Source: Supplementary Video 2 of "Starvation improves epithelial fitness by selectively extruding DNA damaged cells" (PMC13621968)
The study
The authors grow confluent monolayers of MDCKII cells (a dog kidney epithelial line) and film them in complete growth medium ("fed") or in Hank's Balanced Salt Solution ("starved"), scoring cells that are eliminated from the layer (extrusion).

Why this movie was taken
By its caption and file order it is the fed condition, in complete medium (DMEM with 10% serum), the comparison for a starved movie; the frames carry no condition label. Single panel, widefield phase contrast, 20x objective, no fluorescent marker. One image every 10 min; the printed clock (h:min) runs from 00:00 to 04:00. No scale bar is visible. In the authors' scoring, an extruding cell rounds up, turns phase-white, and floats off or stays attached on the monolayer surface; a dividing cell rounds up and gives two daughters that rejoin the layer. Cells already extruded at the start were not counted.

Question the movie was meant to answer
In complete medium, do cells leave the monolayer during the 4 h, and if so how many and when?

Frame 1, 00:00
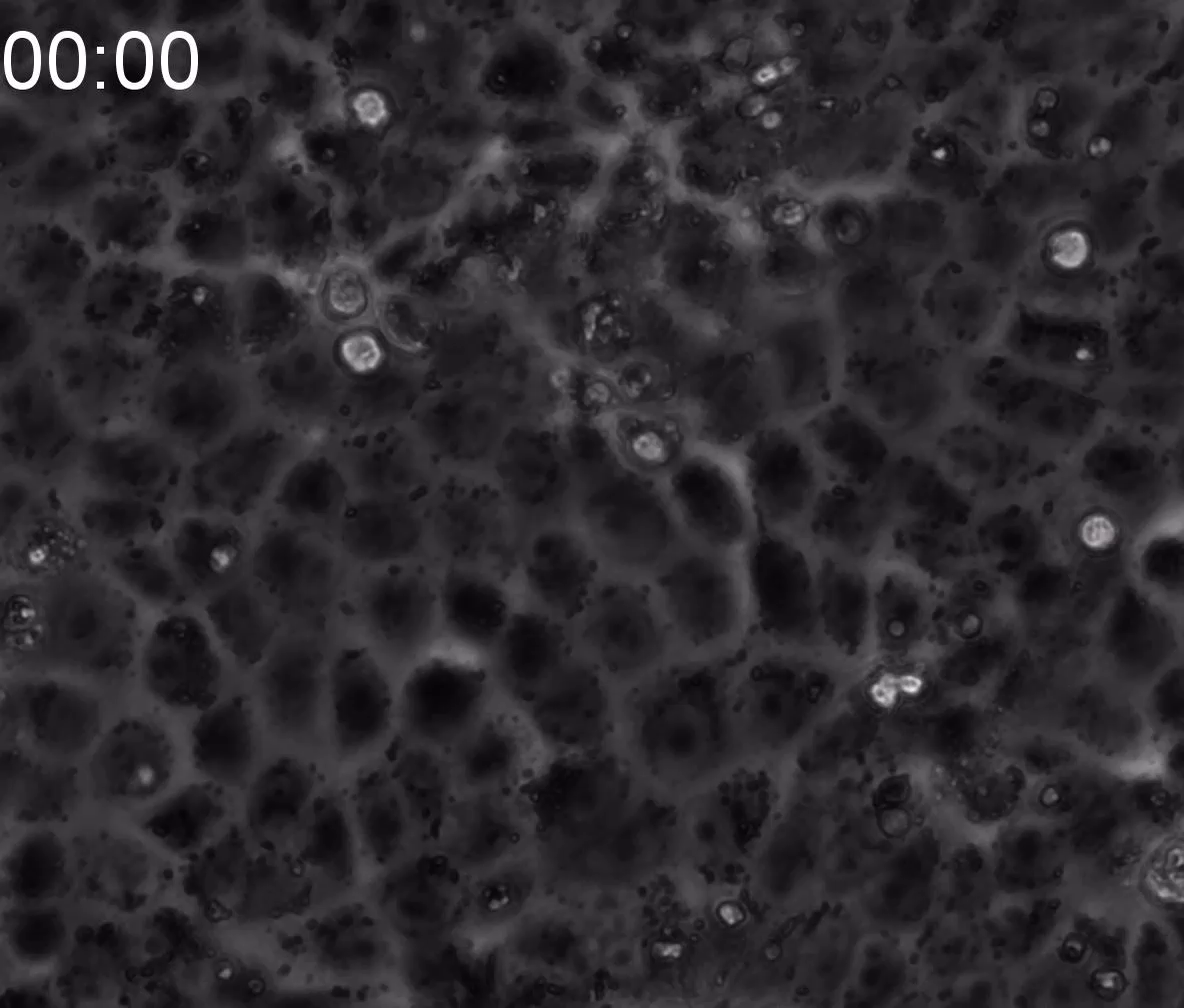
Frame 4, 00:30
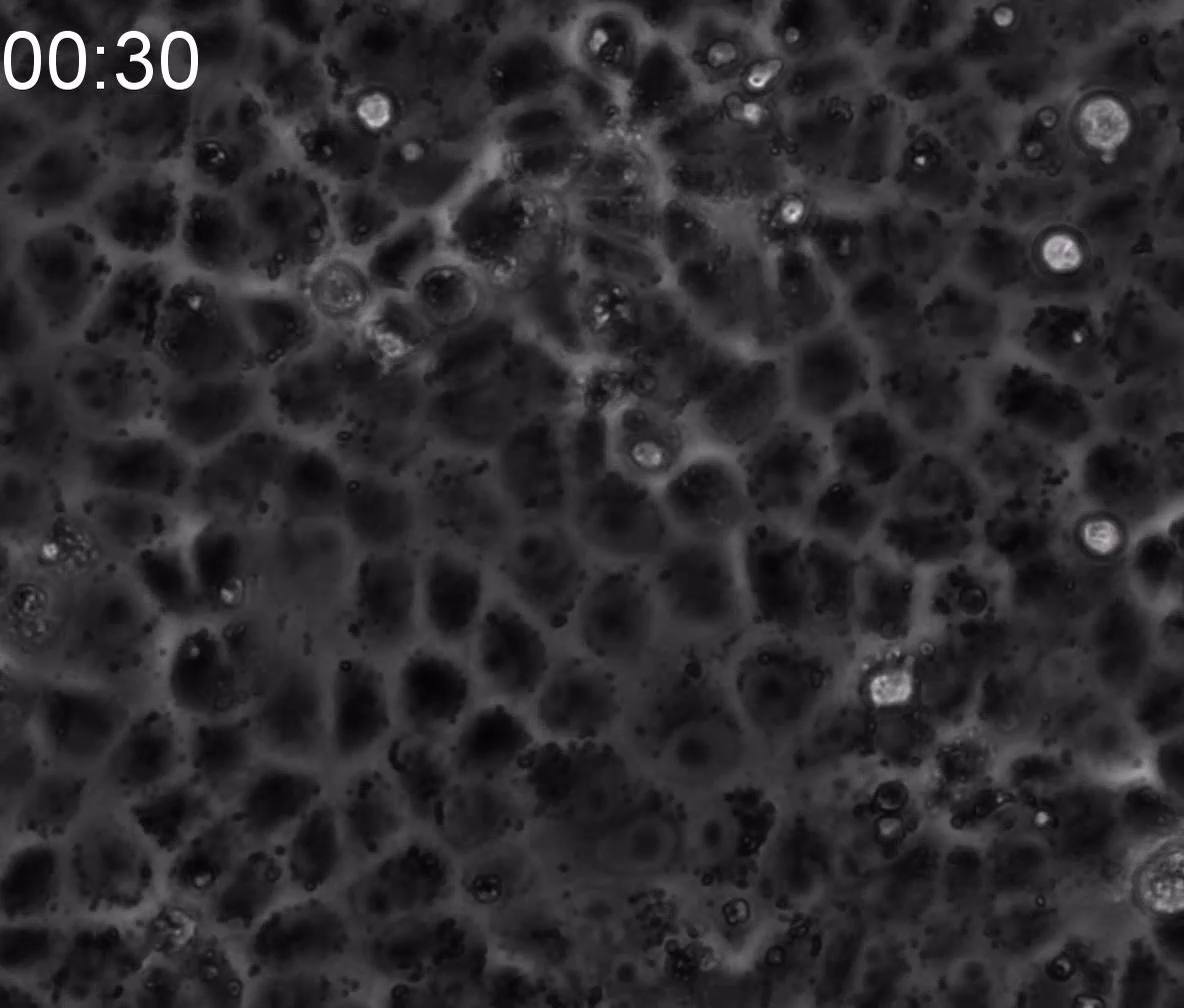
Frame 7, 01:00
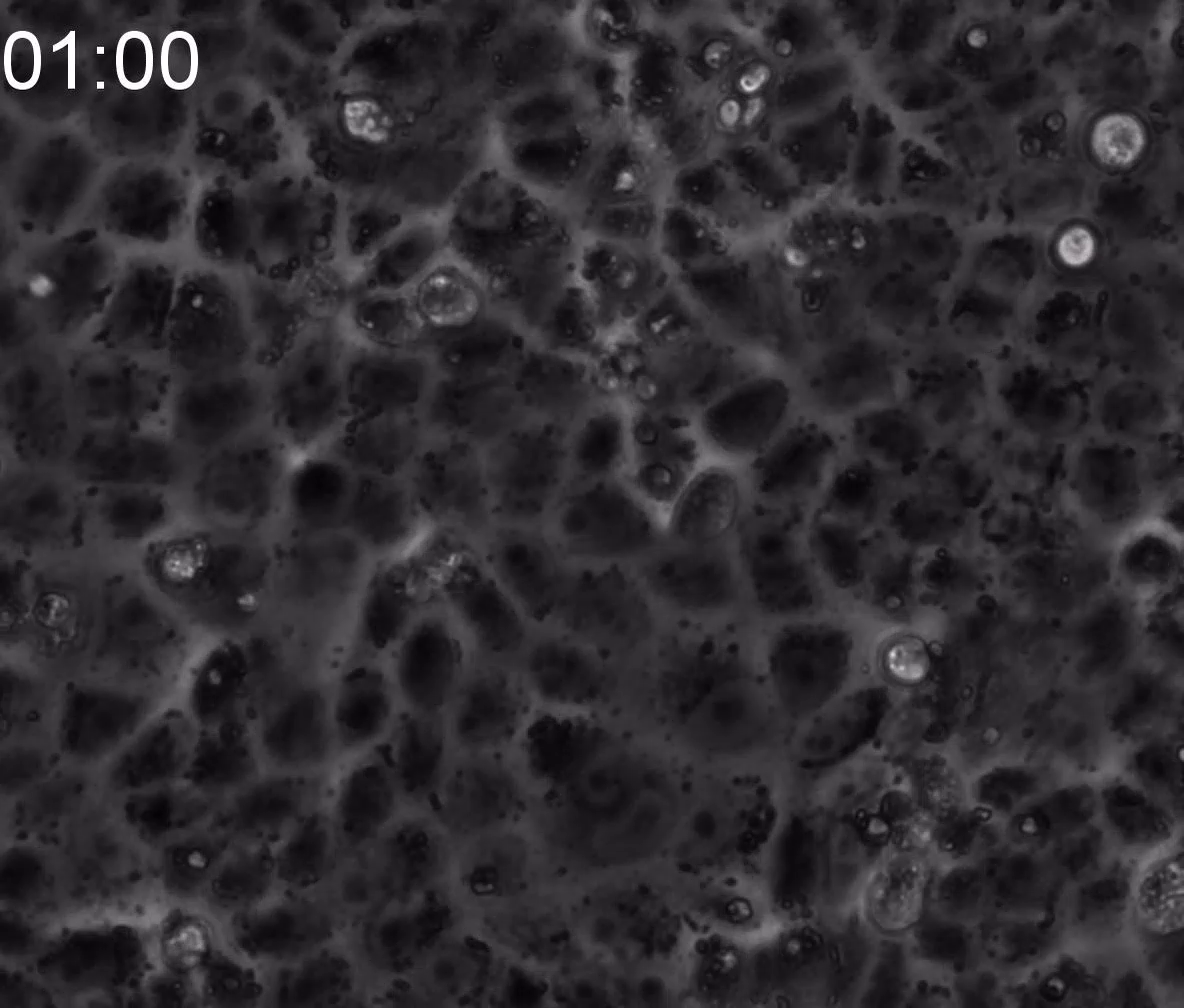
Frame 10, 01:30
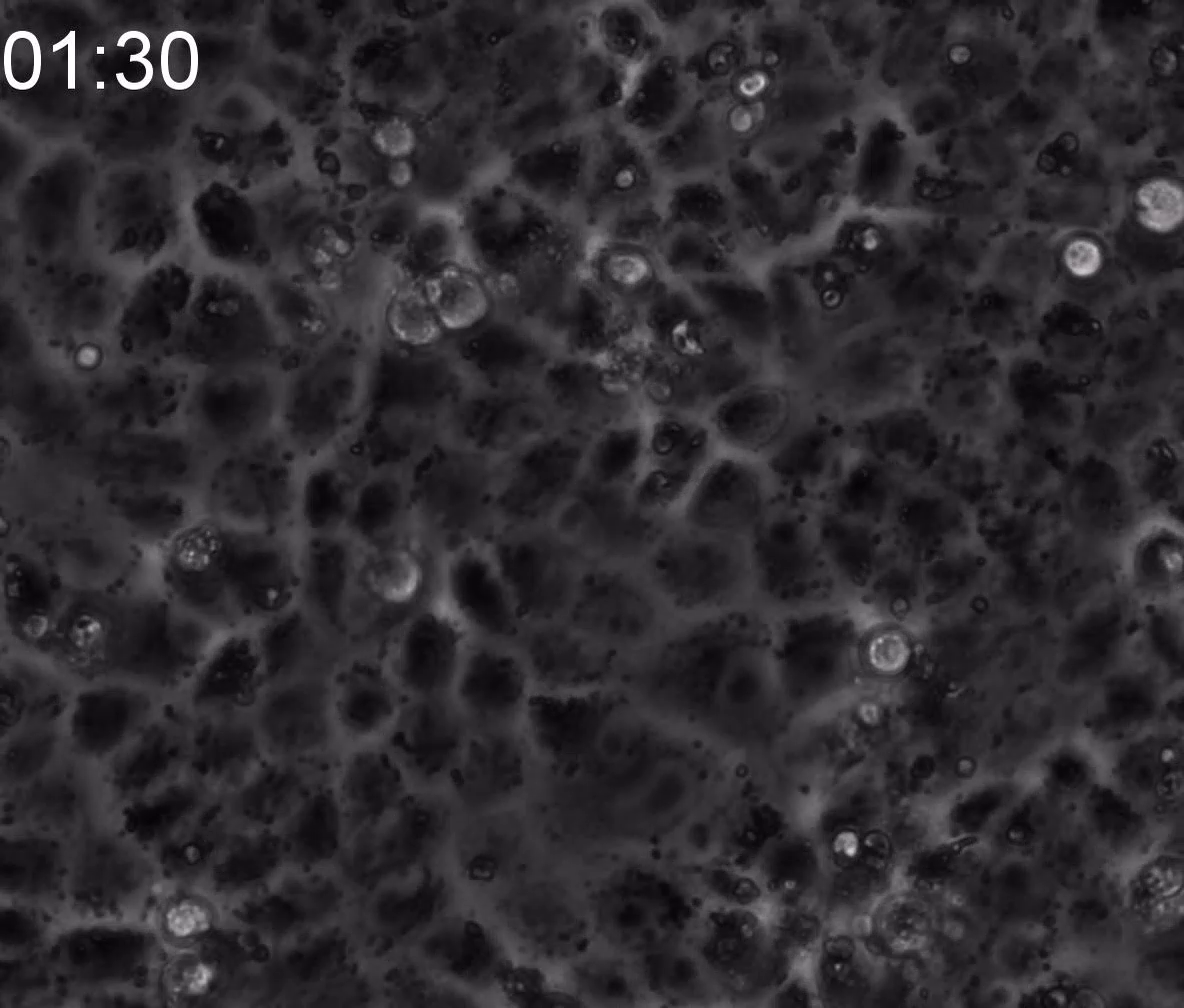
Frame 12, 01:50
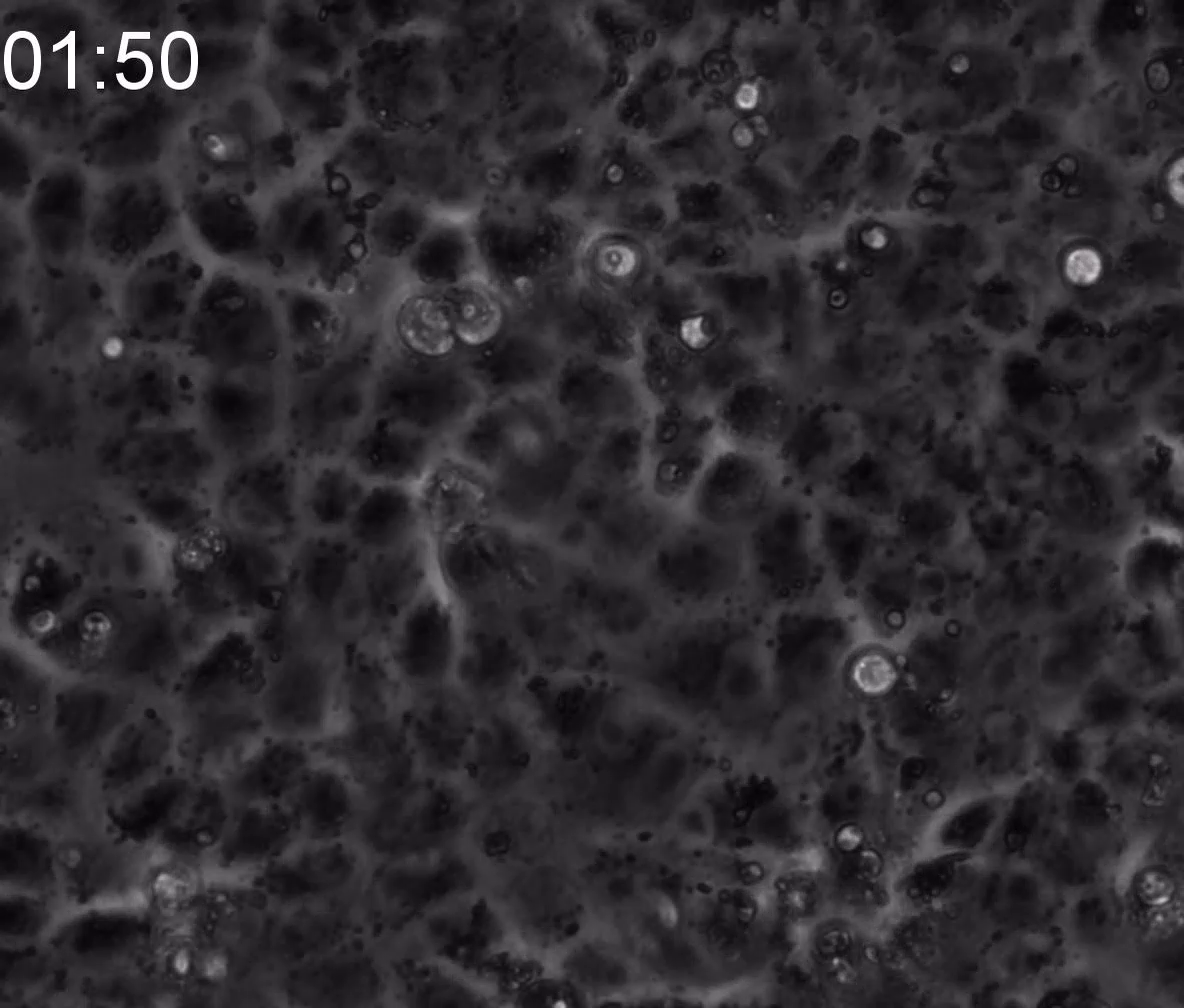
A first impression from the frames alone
New losses tend to arise beside a recent death, so extrusion may be clustered in space and time. Seen: the upper-left pair rounds from 00:20 directly beside two bodies already rounded at 00:00, one breaking up by 00:30 and one fading by 01:00. Left of centre, one cell blebs at 00:50 and leaves by 01:40, then a site about one cell away blebs from 01:50. At the left, a cell rounds at 02:40 against a corpse that has sat there since about 00:40. Most of the well-supported losses thus have a corpse as neighbour. Established: in several epithelia a dying cell triggers ERK or calcium signals in its neighbours, and ERK pulses can protect them for a time, which would space losses out. Inference: the clustering may instead reflect local crowding, spreading damage, or a refractory period that ends after about an hour. The sample is small and could be chance.

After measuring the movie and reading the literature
Lost cells may bunch in space, unproven
In one four-hour film of a fed kidney-cell layer, 4 of 13 clearly seen cell losses arose within about one and a half cell widths of an earlier loss, where about 1.4 would be expected by chance, but the timing gives no sign that one death sets off the next and the bunching weakens when possible double counts are removed.

The reader proposed that new losses in a fed MDCK layer arise beside recent deaths, clustered in space and time. What came out against it goes first. Losses are not significantly closer to corpses or debris than random cells are (p=0.13). They are not closer to the bodies present at the start; all 20 taken together are farther (p=0.026). Shuffling the onset times gives as many close-and-soon pairs as seen: 2 observed, 2.1 expected within an hour. So the corpse link and the clustering in time are not supported.

The individual events are real but less clean than described. In the upper left, one cell of the pair already looks abnormal in the first frame. Left of centre, the first cell blebs with no corpse beside it, and a second blebs about one cell away soon after that body is displaced. At the left, the supposed corpse appears in the same frame in which a similar one two cells away vanishes, so it may have drifted in.

What remains is bunching of losses with each other. Of 13 clear onsets in the field, 4 have an earlier loss within 90 px, against 1.4 expected, and the mean distance to the nearest other loss is 106 px against 178. This holds when any one site is left out, and also without all three of the reader's sites (8 losses, p=0.008). But when onsets less than 60 px apart are merged as possible double counts, the 10 clear losses left are not significantly bunched (p=0.14). Merging also removes real neighbours, which are about 62 px apart, so the data cannot settle it.

In the starved movie 19 of 41 losses have an earlier loss nearby, against 10.4, again with no time coupling (p=0.22) and again lost on merging (p=0.62). The starved excess lies at lags under an hour, as expected from a short wave of losses; it does not identify a trigger.

Patchiness is slightly ahead of chance and counting bias. Its cause is untested: cell counts around 7 losses are not raised. The paper already says fed extrusions are restricted to crowded regions, which would produce patches. A trigger is not excluded, because simulated power in fed is 0.14-0.78. A true cascade is known in EGFR-mutant fly embryos. Nothing here measures ERK or calcium. No figure image could be opened. All counts are one observer's, unblinded, from one field per condition, and claims go no further than that.

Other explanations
(a) Chance, attention bias and double counting, about 38%. FOR: unblinded catalogue by one observer, one field per condition; 7 of 20 fed onsets uncertain; merging at 60 px removes the clear fed signal (p=0.14) and the starved signal (p=0.62-0.70); one 'corpse' may have drifted in; several one-sided tests were made without correction. AGAINST: bunching survives 15 px jitter (median p=0.01), any one-site removal, and removal of all three reader sites (p=0.008). Merging also deletes genuine neighbours, since cells are about 62 px apart.

(b) A death triggers neighbours within about an hour, about 15%. FOR: left-of-centre sequence (10-20 min after the first body is displaced); lower-left pair (50 min, 53 px); in starved 18 of 41 losses follow an earlier one within 60 min and 90 px vs 9.5 expected, though that test does not separate trigger from patch plus a short wave. AGAINST: the time-shuffle test, which does separate them, is null in both movies. Power is low in fed (0.14-0.50 for 13 events, 0.33-0.78 for 20) and 0.55-0.91 for 41, so a trigger is not excluded. Starved clear pairs lean that way (p=0.098).

(c) ERK protection or a 1 h refractory period spacing losses out, about 5%. No short-lag deficit detectable (1 vs 1.4 pairs within 30 min); no sensor was imaged, so the mechanism is untested.

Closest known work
Nearest opened: PMC13621968 (source): fed extrusion restricted to crowded regions. Same cells and movie; it already implies spatial patchiness. Left as new: only the pairwise distance and time-shuffle measurements, in one field per condition, not robust. PMC12571905 (opened, passages): most extrusions occur in crowded regions, and the least energetic crowded cells are selected; passages read show no event clustering. PMC10108703 (opened, passages): spreading apical extrusion after sporadic extrusion in EGFR-mutant Drosophila embryos; a real cascade, in mutant fly tissue; cites Valon 2021. Abstracts only: PMC11308913 (apoptosis-induced ERK waves, MCF10A), PMC9499537 (ERK waves, human colon), PMC8590049 (FGF2 from stressed cells protects neighbours). The primary ERK-dispersal papers were searched for and not found; recalled only.

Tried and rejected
A first body detector marked cell borders (94-131 per fed frame); a stricter one was used (23-47; finds 18 of 20 catalogued fed losses). In starved it still marks borders (86% of random cells within 75 px), so the corpse-distance test there is uninformative. Single-frame out-of-focus bodies and the large body arriving at upper right at frame 3 were treated as floating. Pair counts at 130 px after merging were not significant in fed (p=0.13, 0.36). Knox tests at other radii and delays: no excess. Not runnable here: blinded second catalogue, more fed fields, ERK or caspase sensors, laser killing.

